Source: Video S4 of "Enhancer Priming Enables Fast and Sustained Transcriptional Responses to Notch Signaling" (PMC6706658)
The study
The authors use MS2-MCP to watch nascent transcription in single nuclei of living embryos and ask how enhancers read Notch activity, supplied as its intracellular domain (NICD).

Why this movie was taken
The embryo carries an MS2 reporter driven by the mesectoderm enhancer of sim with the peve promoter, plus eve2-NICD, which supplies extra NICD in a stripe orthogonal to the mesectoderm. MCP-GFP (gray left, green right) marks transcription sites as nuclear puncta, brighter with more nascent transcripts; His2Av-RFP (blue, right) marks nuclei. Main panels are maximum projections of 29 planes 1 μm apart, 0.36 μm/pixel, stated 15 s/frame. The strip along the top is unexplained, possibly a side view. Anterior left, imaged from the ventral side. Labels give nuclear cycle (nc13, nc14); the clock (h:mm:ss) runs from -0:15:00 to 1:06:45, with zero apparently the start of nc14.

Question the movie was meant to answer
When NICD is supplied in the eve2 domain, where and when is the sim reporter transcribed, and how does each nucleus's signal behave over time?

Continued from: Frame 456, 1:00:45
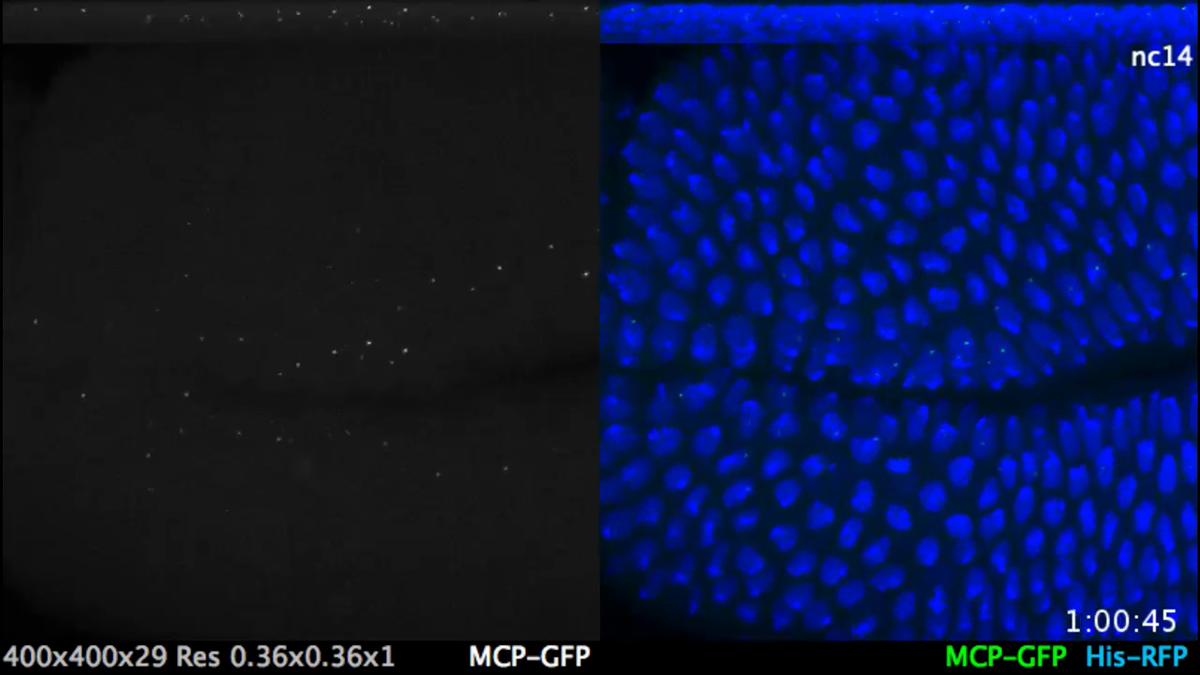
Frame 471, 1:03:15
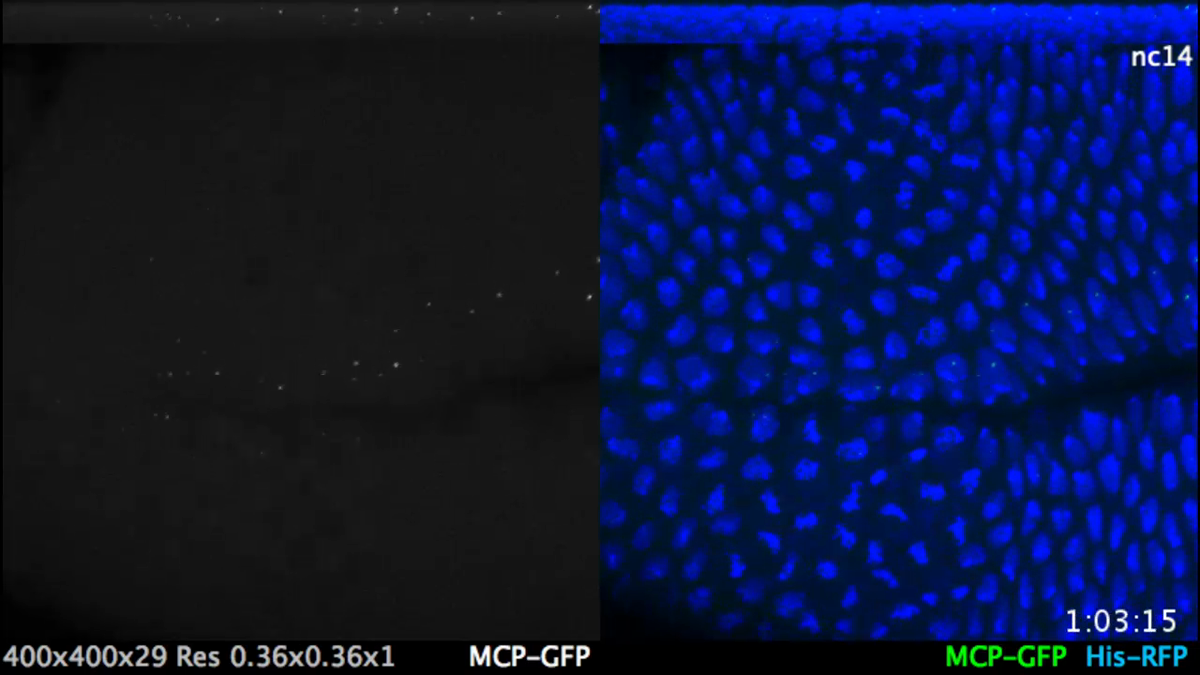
The blastoderm cells have begun mitosis 14, in patches rather than in a field-wide wave. A few nuclei on both flanks were already compact or lobed at 1:00:45. By 1:03:15 His2Av-RFP shows many condensed masses and plate-like bars around the middle of the field, while posterior nuclei mostly remain narrow and in interphase. Clear sister separation is not established. In known embryos, local zygotic String/Cdc25 activates Cdk1 in bilateral mitotic domains once cell membranes isolate the cells, which fits this pattern.

MCP-GFP puncta nearly disappear from the flank that was already thinning. Mitotic condensation may have contributed to that loss, which I earlier attributed mainly to falling inputs. But posterior row loci there also vanish among interphase nuclei, so falling NICD or enhancer inputs still seem likely. The other row and several lip loci keep transcribing.

Anterior loci move anteriorly about 5–7 μm while posterior ones barely shift, continuing axial stretching; the seam and nearby row move the same way, indicating residual rolling.

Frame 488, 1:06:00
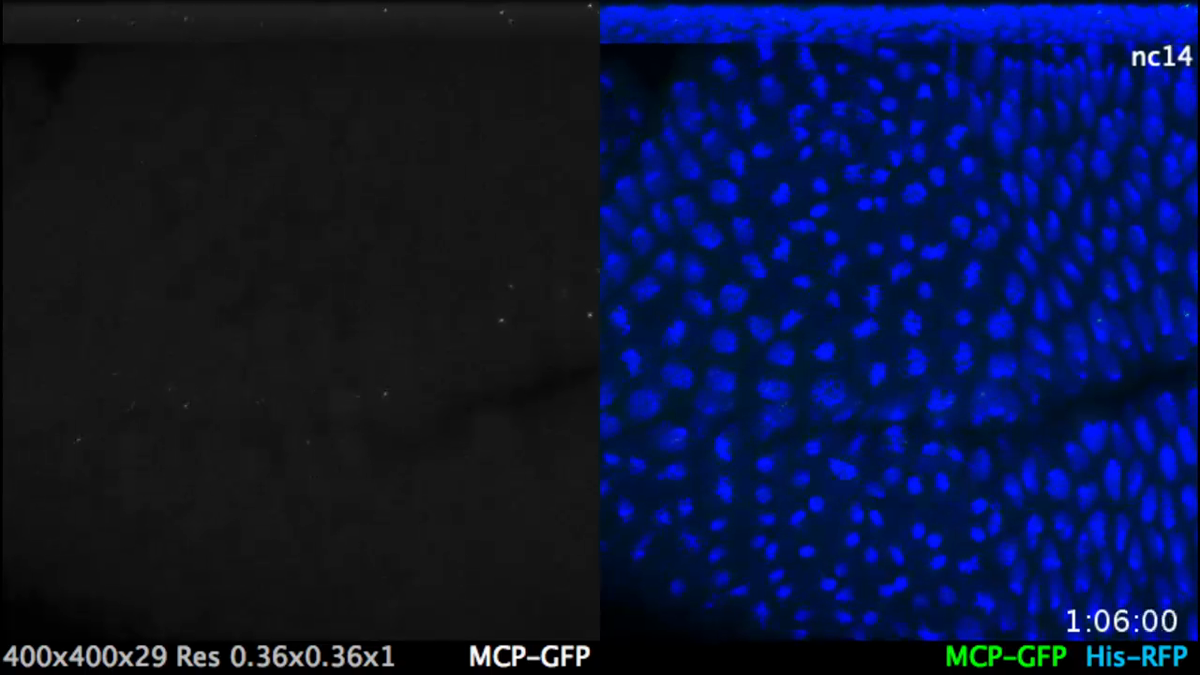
The ectodermal cells are completing mitosis 14 in patches, and *sim* transcription is nearly ending. Sister separation, unclear before, is now evident: in the middle of both flanks, His2Av-RFP plates give way from about 1:04:15 to pairs of small masses, and by 1:06:00 these crowd the area. Posterior nuclei stay elongated and in interphase, fitting local rather than field-wide control.

Beside the seam, a line of large, rounded nuclei lags behind. One becomes grainy by 1:05:30–1:06:00, probably early chromosome condensation. Their position and *sim* puncta suggest mesectoderm, which in known embryos divides as its own mitotic domain. Followed back in time, the bright near-seam loci come from the row or the nuclei just on its ectodermal side, not from the lip loci of early gastrulation, which sank earlier. The row has thus replaced the mesoderm at the seam.

MCP-GFP retains only scattered puncta. One of the two brightest near-seam loci is nearly gone and the other has faded, as condensation would predict. Posterior row loci also disappear among interphase nuclei, so mitosis cannot be the whole cause; waning NICD or enhancer inputs probably contribute.

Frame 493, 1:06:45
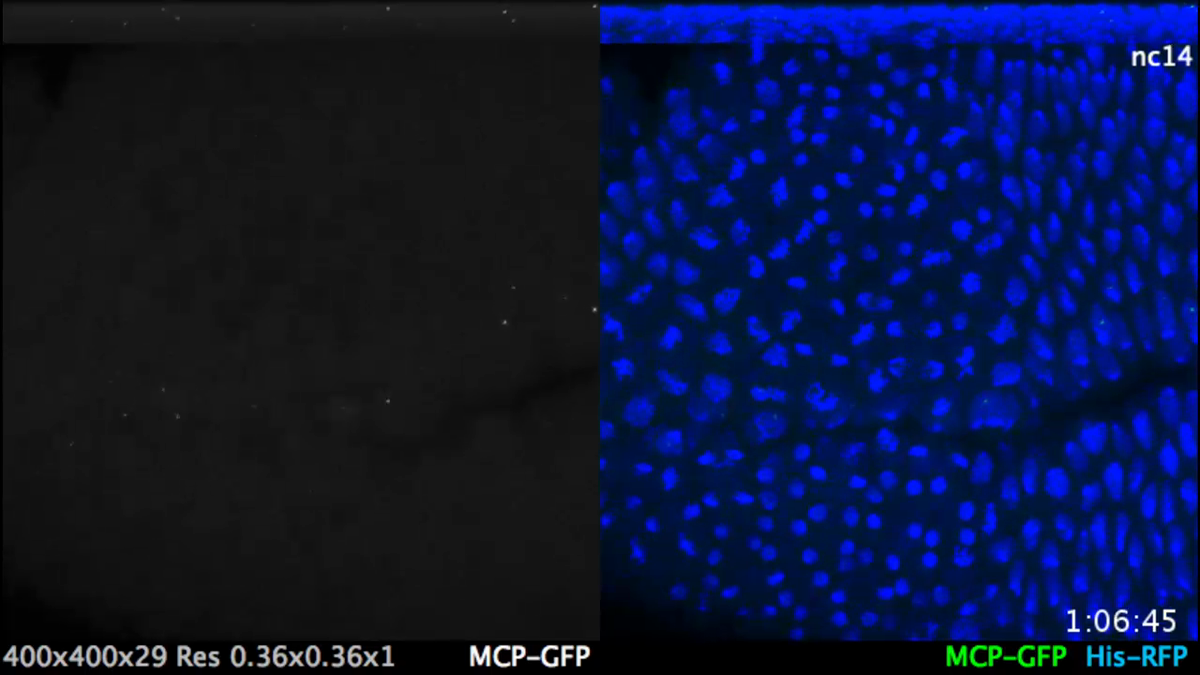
The *sim* reporter's activity ends as sparse, isolated loci while mitosis 14 reaches the cells beside the ventral seam. The grainy nucleus noted at 1:06:00 has coarsened into a broken ring of condensed chromatin, probably prometaphase, confirming mitotic entry. A nearby nucleus becomes a narrow bar, and slightly farther from the seam several plates split into sister pairs by 1:06:15. Many daughters elsewhere are now rounder, as expected when interphase nuclei re-form.

Several large near-seam nuclei remain uncondensed, and at least one still carries an MCP-GFP punctum, so transcription outlasts that of dividing neighbours. Posterior loci also persist among interphase nuclei. Mitosis therefore probably silences individual loci within a broader decline.

Anterior loci shift another 1–2 μm anteriorly, extending the axial stretching.

Overall, apart from brief scattered firing in nc13, transcription began in a NICD-favoured band, joined two gappy mesectoderm rows, strengthened in the rows as the furrow closed, and faded nucleus by nucleus. NICD broadens and advances the response, including into presumptive mesoderm that then sank, but enhancer context still shapes its strength and duration.

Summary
Notch's intracellular domain (NICD) normally converts Su(H) from repressor to activator on the *sim* enhancer in two mesectoderm rows; eve2-NICD adds a crossing stripe. During nc13 some ten scattered nuclei fired for a minute or two, without pattern, before about -11:00. The syncytial nuclei then entered mitosis in waves from about -8:00, separated sisters by -4:45 and rebuilt interphase nuclei by -2:00. Lasting MCP-GFP puncta appeared from 21:45, first as a loose cluster. By 39:15 they formed a patchy band crossed by one gappy row.

Ventral furrow formation began around 43:00. The probable mesoderm, with its own *sim* puncta, sank and the flanks converged, bringing the second row into clear view by 52:45 and carrying both rows toward the seam. Row loci roughly doubled in brightness by 55:00. Puncta then fell in number from about 56:00, steeply after 58:00. Patchy mitosis 14 was under way by 1:03:15, when anterior tissue was still stretching away. By 1:06:45 only scattered loci remained active.

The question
Where: with eve2-NICD, *sim* is transcribed in a band crossing both mesectoderm rows (39:15, 46:45, 55:15), in roughly a third of its nuclei at a time. It includes the territory between the rows that later invaginates, where loci are dimmer and briefer. So NICD can activate *sim* in presumptive mesoderm, as light-induced NICD does with Snail present [PMC12898112]; Snail itself is not imaged. The study's m5/m8 movie with eve2-NICD shows a band that stops at the rows, so the enhancer matters.

When: lasting activity starts at 21:45–25:00 at and beside one row on its ectodermal side, against about 28 minutes in the study's embryos without eve2-NICD. NICD therefore advances onset, in agreement with later work [PMC8543148].

Each nucleus: many band and row loci stay detectable for 20–39 minutes, in over 90% of time points in most, but brightness rises and falls several-fold, sometimes almost to nothing: sustained activity with strong fluctuation. Row loci brighten about twofold during furrow closure while diffuse MCP-GFP stays steady; invagination has a similar effect on an m5/m8 reporter [PMC9183233]. Rolling and depth also alter brightness.

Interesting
1. Transcription declines before and outside mitosis. Puncta thin from about 56:00, and posterior loci vanish among interphase nuclei. NICD or enhancer inputs may be falling, with mitosis silencing further loci. Diffuse MCP-GFP barely changes, so bleaching is a minor factor, though burial removes some loci. Test: track intensity and mitotic state per nucleus, image NICD, and repeat in *string* mutants, which skip mitosis 14.

2. Large, rounded nuclei beside the seam divide late, and at least one still transcribes at 1:06:45. Loci here trace back to the row and nuclei just beside it, so they are probably mesectoderm, with division timing perhaps affecting how long *sim* stays active. Their lag is clear, their identity probable and the link speculative. Test: co-label endogenous Sim, then force early division with heat-shock *string*.

3. Abnormal posterior nuclei are largely lost. Irregular in nc13 and clumped at -2:00, the patch later fades as neighbours fill the space. Nuclear fallout is likely, but descent and lineage are unresolved. Test: track nuclei through the z-stack, and block the Chk2 checkpoint, which drives fallout after DNA damage.

